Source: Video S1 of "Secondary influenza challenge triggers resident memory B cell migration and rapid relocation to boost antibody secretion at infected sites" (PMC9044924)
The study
The authors use a fate-mapping reporter mouse and two-photon microscopy of live lung slices to follow memory B cells and plasma cells after influenza infection and after re-exposure.

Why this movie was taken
It is part of the basic description of the lung in the memory phase, 42 days after intranasal influenza infection, with no rechallenge. The mice are BAT reporters (Blimp1-mVenus, AID-Cre, Rosa26-tdTomato): B cells that have ever switched on AID are permanently tdTomato-positive, and mVenus reports Blimp1, a plasma cell marker. Red: tdTomato only (memory or germinal centre B cells). Yellow to orange: tdTomato plus mVenus (plasma cells). Blue: collagen, by second harmonic signal. The label does not explain green-only cells. The field holds a compact red aggregate, of the type the paper finds in iBALT-like (bronchus-associated lymphoid tissue) structures, and a nearby plasma cell cluster. The movie opens with a title card; one panel follows. Z depth 65 µm; explant stacks were taken every 15-30 s; the printed clock ends at 16 min. Scale bar 50 µm.

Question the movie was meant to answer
How do the red cells in the aggregate and the plasma cells in the cluster behave over time?

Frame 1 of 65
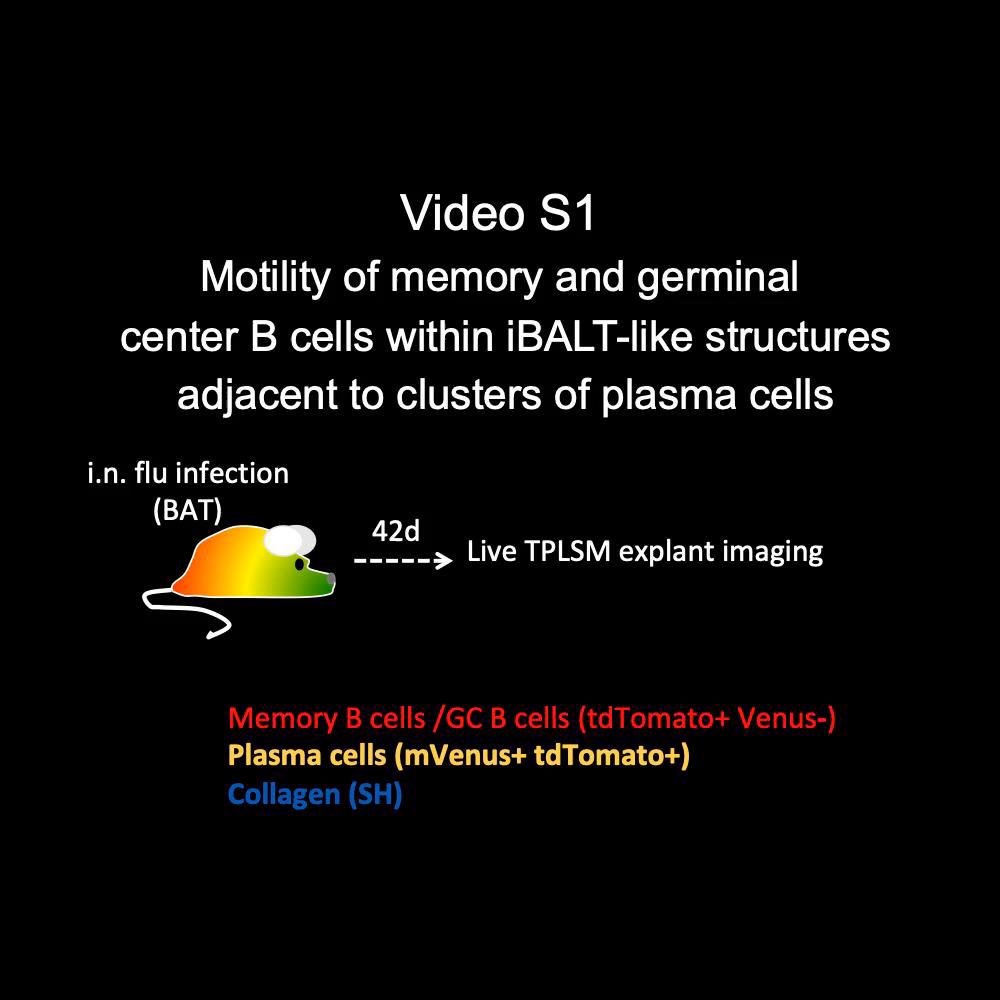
Six weeks after influenza infection, a mouse lung still holds B-lineage cells that the infection recruited. During the response, activated B cells switch on AID, the enzyme that drives somatic hypermutation and class switching; in BAT mice this permanently marks them and their descendants with tdTomato. Cells carrying tdTomato without mVenus are memory or germinal centre B cells, which the reporter alone cannot separate. Those that also turn on Blimp1, the regulator that commits them to antibody secretion, add mVenus and read as plasma cells. In other work, iBALT forms around airways and vessels after infection, where stromal chemokines such as CXCL13 hold B cells together and allow them to crawl, while plasma cells usually lose CXCR5 and settle in survival niches outside the follicle. Collagen, seen by second harmonic, will outline the tissue framework.

The experiment asks whether B cells in the aggregate patrol or stay put, and whether neighbouring plasma cells behave differently. With no rechallenge, any movement should reflect resting memory-phase behaviour, though in an explant without blood flow or breathing.

This frame is only the title card, giving the 42-day design and marker key; it shows no tissue, so the cells' state cannot yet be judged.

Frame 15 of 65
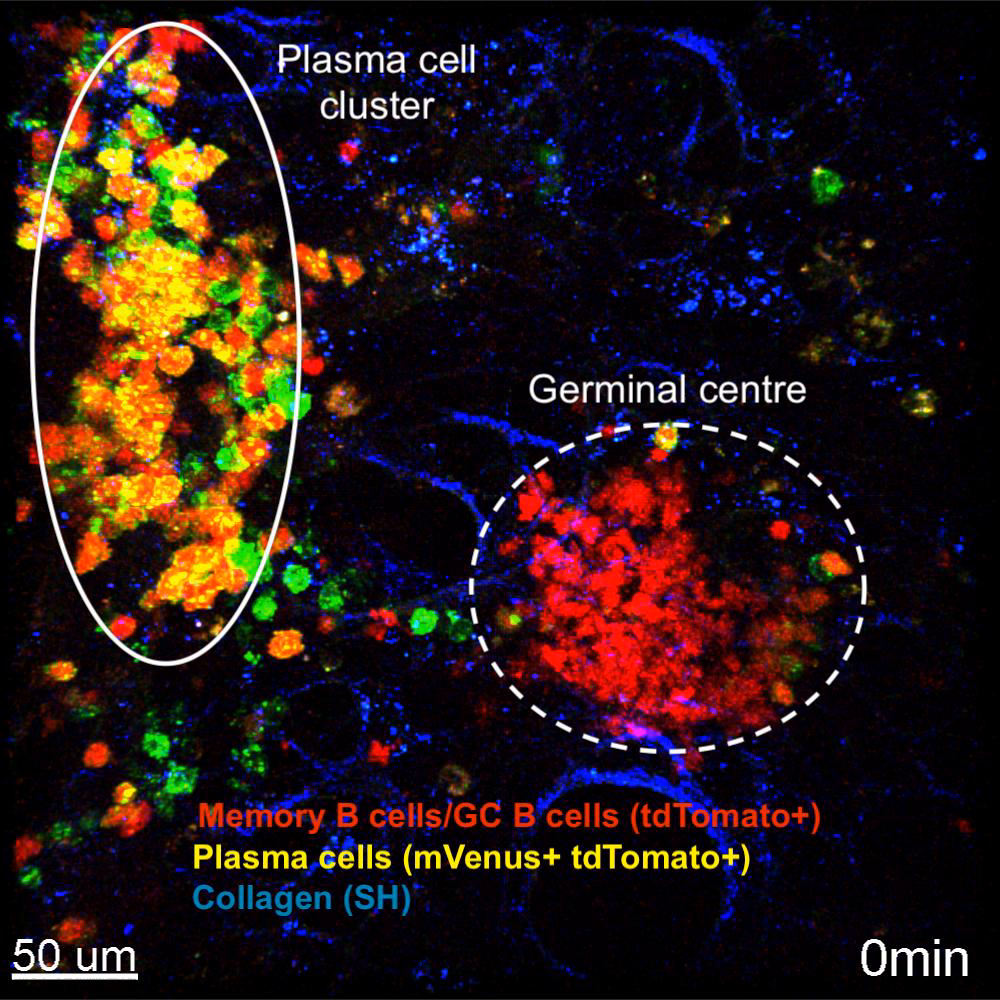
At 42 days the lung keeps its B-lineage cells in two separate neighbourhoods. tdTomato-only cells pack into a compact aggregate a little over 100 µm across, while cells carrying both reporters form a plasma cell cluster about 250 µm long, some 90 µm away. This fits a division of labour: stromal chemokines probably hold B cells together in the aggregate, while cells that turn on Blimp1 leave or settle elsewhere to secrete antibody. A few mVenus-positive cells at the aggregate's edge and in the gap could be emigrants, but one time point gives no direction. The authors call the aggregate a germinal centre; the reporter alone cannot show that.

Plasma cells vary in mVenus relative to tdTomato, perhaps reflecting maturity. mVenus-only cells among them may be plasma cells that never recombined the tdTomato locus, or other Blimp1-expressing cells. Curved collagen bands beside the aggregate probably mark airway or vessel walls. The clock reads 0 min, so motility cannot yet be judged.

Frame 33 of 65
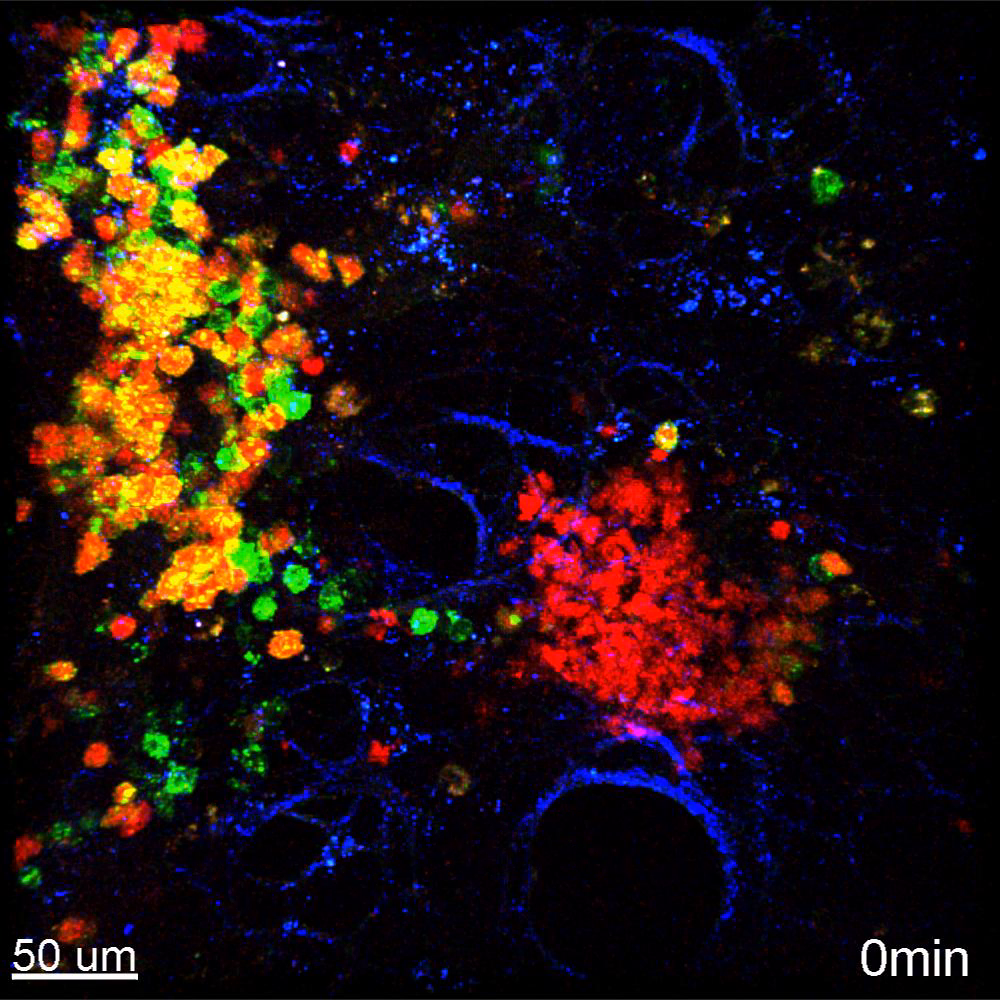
The cells have not moved because no biological time has passed: the clock still reads 0 min and every cell holds its earlier position and shape. This says nothing yet about whether either population is motile.

With the annotations gone, the tissue setting is clearer. The B cell aggregate sits against the collagen wall of a rounded space about 80 µm across, probably an airway or vessel. That fits the bronchovascular site where iBALT forms in other work, though collagen alone cannot tell the two apart. Smaller collagen-lined spaces nearby may be alveoli or small vessels.

Between the two neighbourhoods, several mVenus-only cells and a few tdTomato-positive cells lie near a thin collagen strand reaching the aggregate. Stroma there might offer a route or a niche, but only tracks could show traffic.

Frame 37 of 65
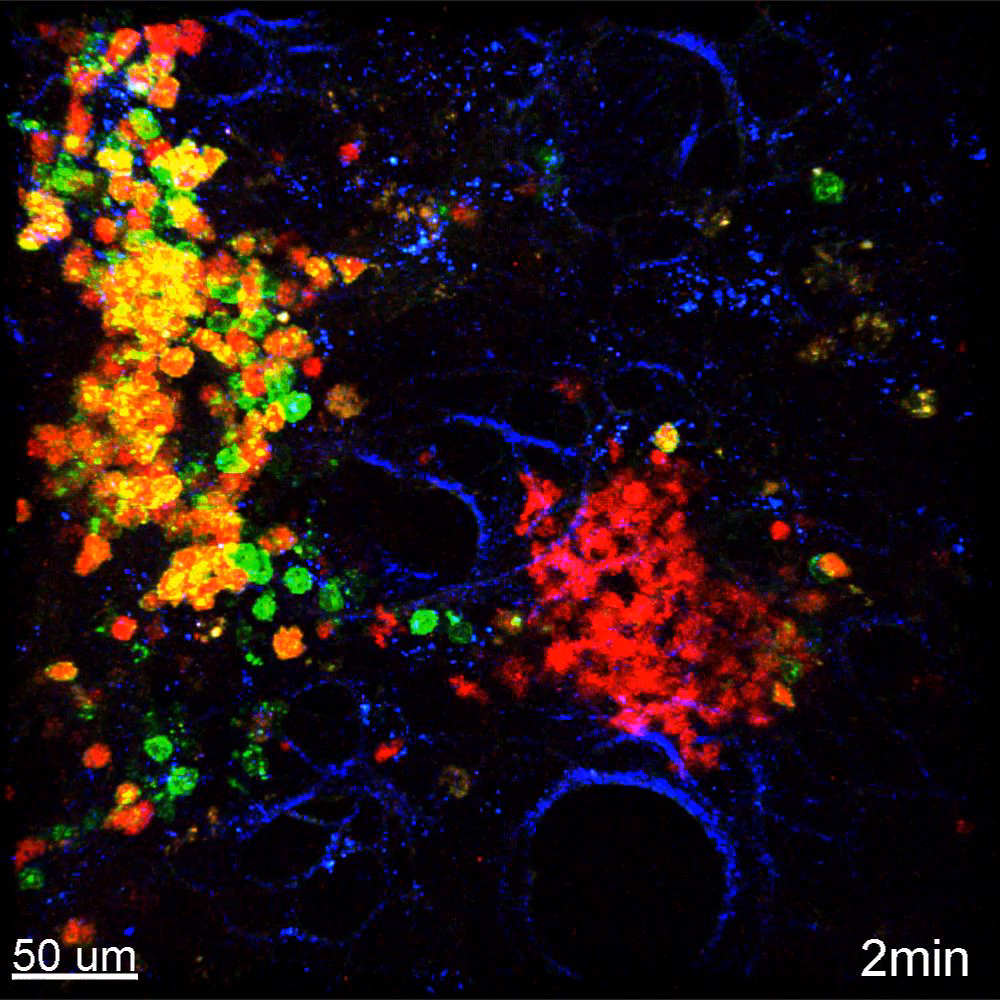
The B cells in the aggregate are actively crawling, while most plasma cells are sessile. In two minutes the tdTomato-only cells reshuffle: gaps open in the middle of the aggregate, cells at its edge next to the neighbouring collagen-lined space narrow to points, and more cells come to lie along the collagen wall of the large rounded space. A lone tdTomato-only cell outside it stretches and shifts slightly. Yet the aggregate keeps its place, as expected if cells turn over their neighbours inside a stroma that retains them.

Not every tdTomato-only cell moves: a small one directly beneath the plasma cell above the aggregate, and a round one standing off the aggregate's flank, both keep their sites. Arrest is therefore not confined to cells that switched on Blimp1.

Most plasma cells hold position, with small shape changes at the cluster margin and beside the aggregate, so they can still remodel their surface while probably anchored by niche adhesion. The larger collagen walls stay put, which argues against sideways drift. Collagen strands within the aggregate become clearer, however, so a small depth shift may explain some newly visible cells, including one beside the aggregate that brightens by 1 min.

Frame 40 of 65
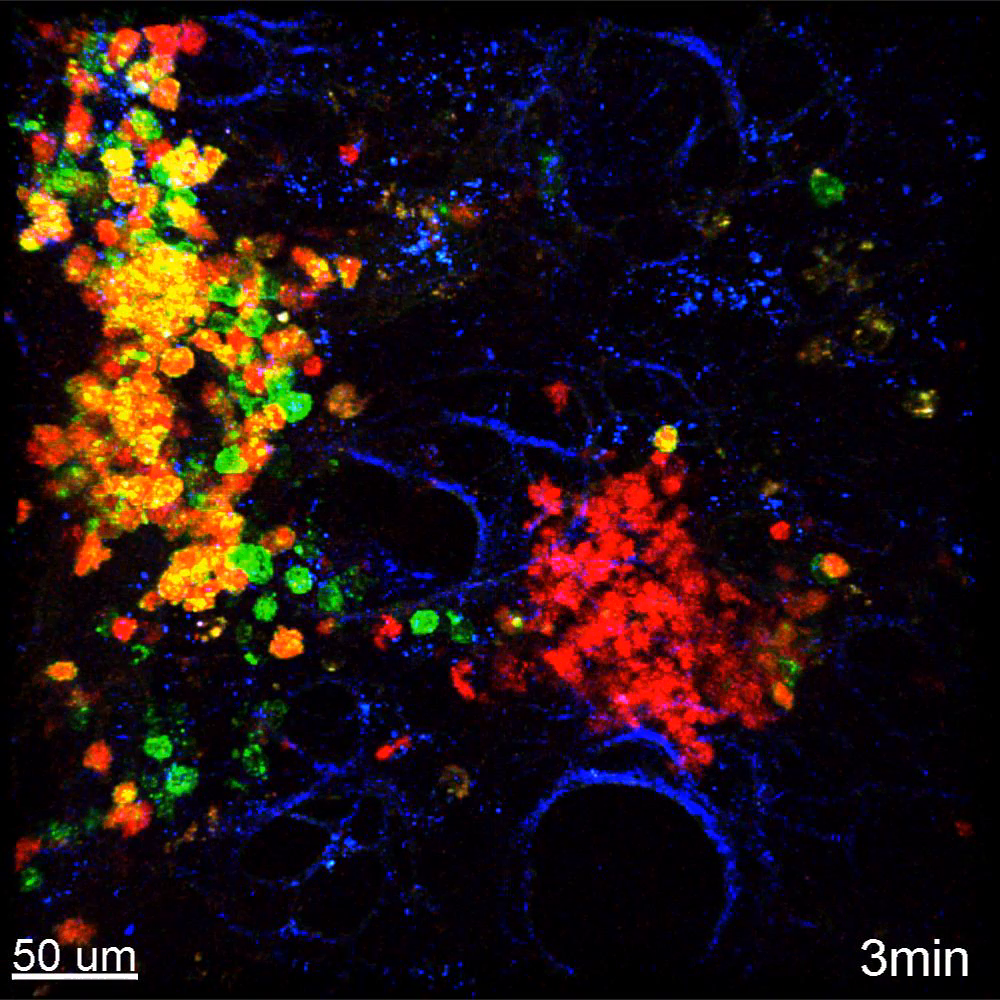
The B cells in the aggregate keep exchanging neighbours within a minute. The central gap that had opened by 2 min is filled again and new gaps appear between other cells, while the aggregate's overall outline barely changes. That fits crawling inside a retaining stroma rather than dispersal, though some cells may have entered from another depth.

At the edge facing the collagen-lined space, the pointed tdTomato-only cells become more compact. The tdTomato-only cell that had appeared beside the aggregate lengthens into a curved, upright shape but shifts only about 3 µm. Its visible area grows by half, so part of it, or a second cell touching it, is probably still rising into the imaged depth; actomyosin-driven probing may add to the change of shape.

Plasma cells in the cluster still hold their places, as does the one at the aggregate's upper edge. The mVenus-only cells in the gap also stay put, so they show no sign of traffic between the neighbourhoods yet. One isolated mVenus-only cell far from both becomes more angular without leaving its site, so being sessile does not mean being inert.

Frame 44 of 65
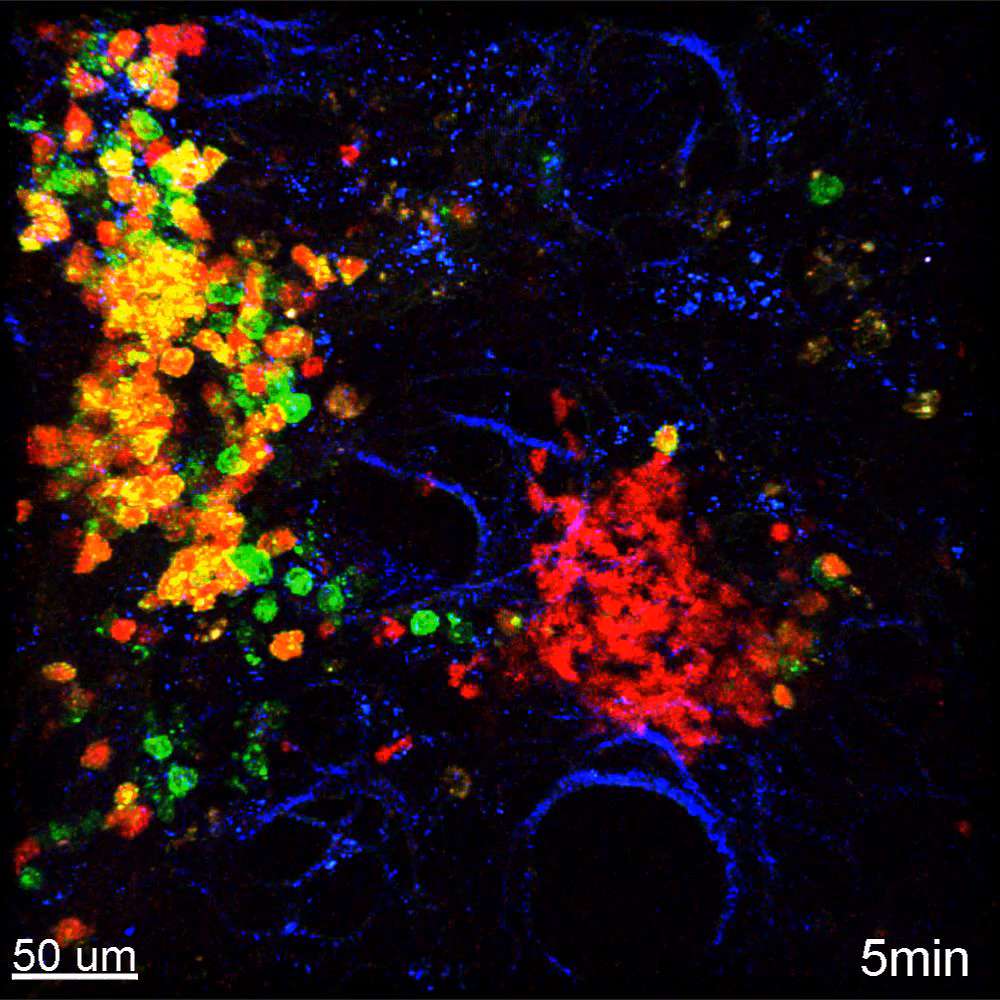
The B cells keep crawling inside the aggregate, and at its edge beside the smaller collagen-lined space one now detaches. Between 3 and 5 min a tdTomato-only cell pushes a thin process out from the compact group there, then a separate body stands 14-16 µm from the remaining edge cell. That body is as large as a lone B cell, and the edge group shrinks to match, so a whole cell has probably moved out. It lies near fine collagen, so fibres or associated stroma may guide it, but whether it is leaving for good cannot be told yet. Beyond it, another tdTomato-only cell stays elongated while a further tdTomato-positive cell or process appears between it and the collagen, perhaps from another depth.

Gaps still open and close among the interior cells. The tip along the large space's wall pulls back a few micrometres, so the border fluctuates in both directions. The curved cell outside resolves into two touching bodies whose combined area barely changes, probably a constricted cell or two cells in contact, with no evidence of division.

Plasma cells hold position, including the one at the aggregate's upper edge, so moving neighbours do not dislodge it. The isolated mVenus-only cell rounds up again in place.

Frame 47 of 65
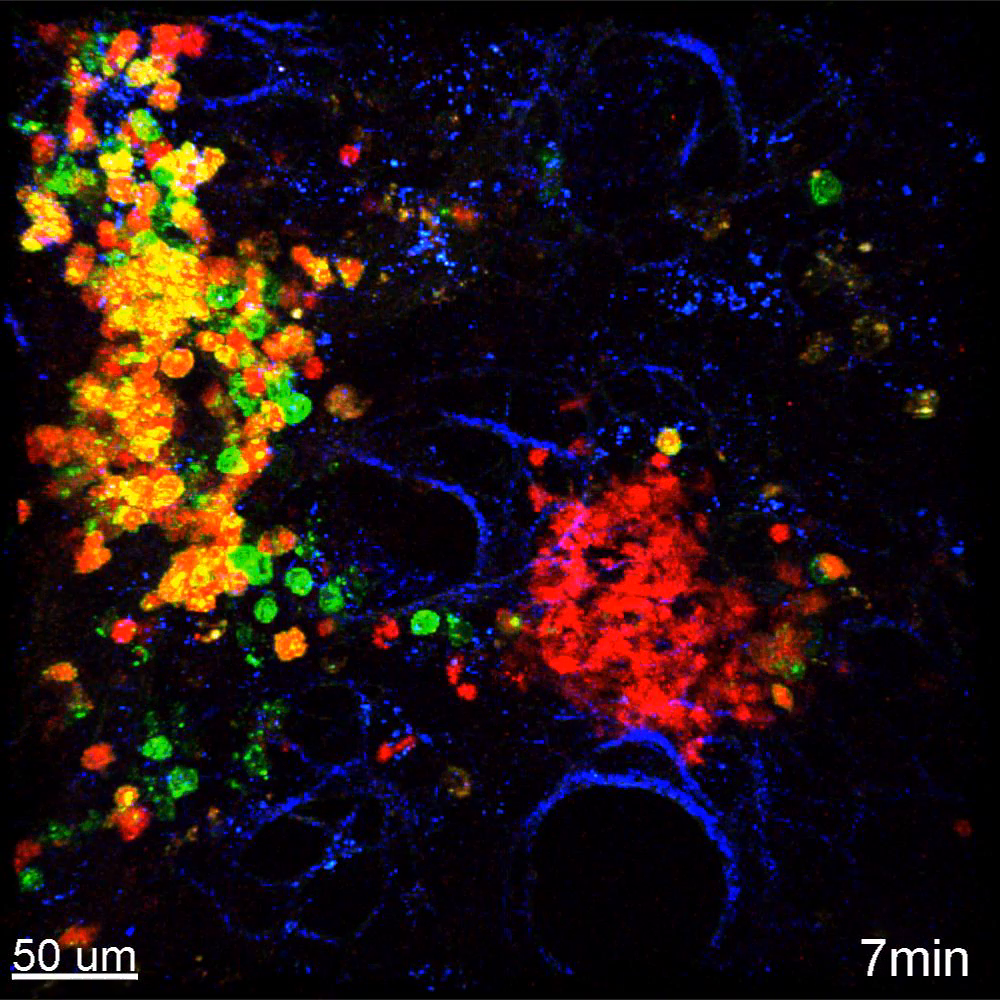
The B cells keep circulating within the aggregate, and movement at its edge is stop-and-go. The tdTomato-only cell that detached by 5 min neither travels on nor returns: through 7 min it rounds up beneath the thick collagen strand, shifting only 1-2 µm. Beyond it, the elongated cell shrinks to a short bar lying crosswise, so it has either turned or is leaving the imaged depth.

At the collagen wall of the large space, the tip that had pulled back pushes out again by several micrometres, probably as B cells crawl along the wall. At the opposite end, B cells that had crowded up behind the small tdTomato-only cell beneath the sessile plasma cell begin to draw back. That small cell has kept its place since 0 min, so the pair is a lasting association, though it gives no proof of signalling. The two bodies outside the aggregate join and then part again. Each comes close to the size of a lone B cell, which favours two cells with shifting contact over division.

Most plasma cells remain anchored, although one tdTomato-rich cell in the cluster's far end appears to lengthen.

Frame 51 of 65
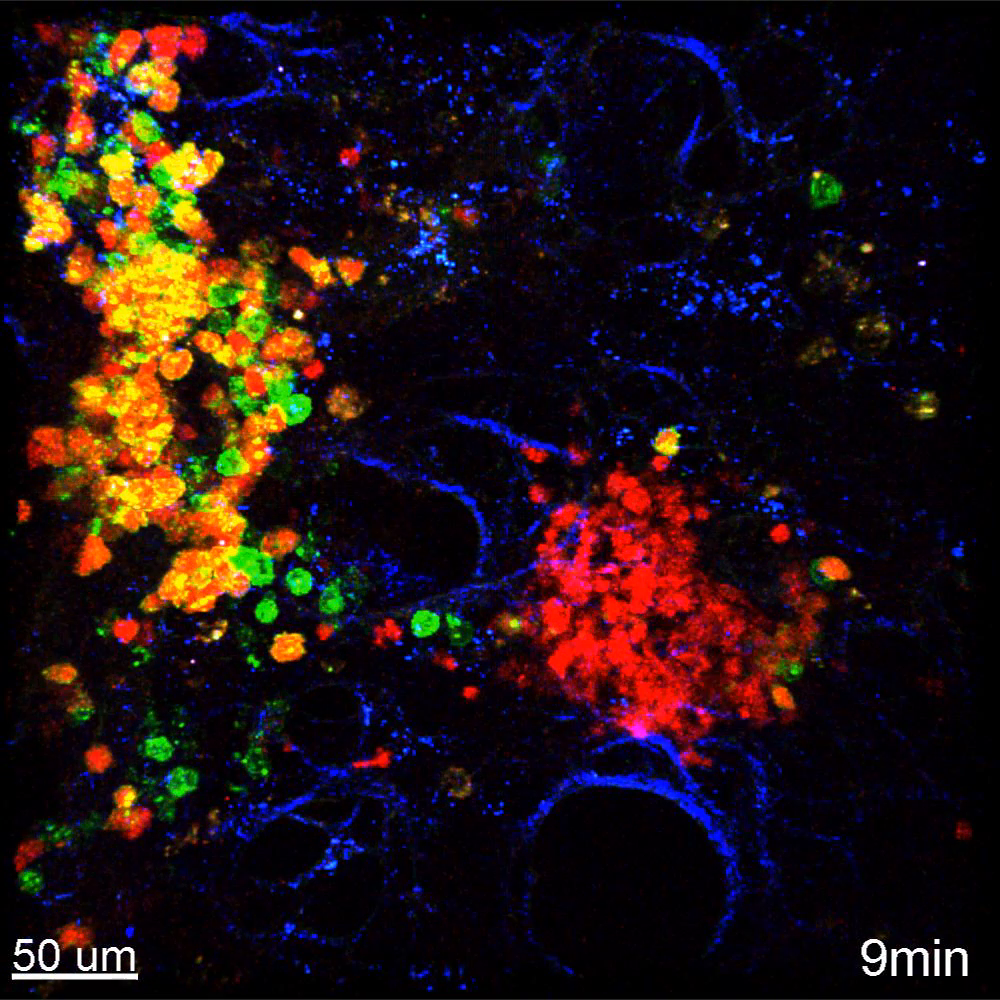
The B cells keep circulating inside the aggregate, while those outside it move independently of one another. The two touching bodies beside the aggregate separate to about 14 µm between centres by 9 min, one shifting toward the mVenus-only cells of the gap while the other rounds up in place, so they were probably two cells in contact. The lone tdTomato-only cell farther out stretches toward the nearby collagen-lined space between 7 and 9 min, shortens, then extends again, ending about 9 µm away. This suggests cycles of protrusion and retraction, probably actomyosin-driven.

At the large space, tdTomato signal builds up over the crest of the collagen wall and persists, so B cells probably press against or along it. The tip farther along briefly rounds up, then flattens. On the opposite edge, the B cell that had detached from the aggregate stretches along the thick strand by 8 min and compacts again with only about 2 µm of net gain, consistent with probing. The short bar beyond it fades, which favours departure from the imaged depth over turning.

Most plasma cells remain anchored. The one above the aggregate keeps its small B cell neighbour beneath it, though the function of their proximity is unknown. mVenus-only cells in the gap still show no traffic.

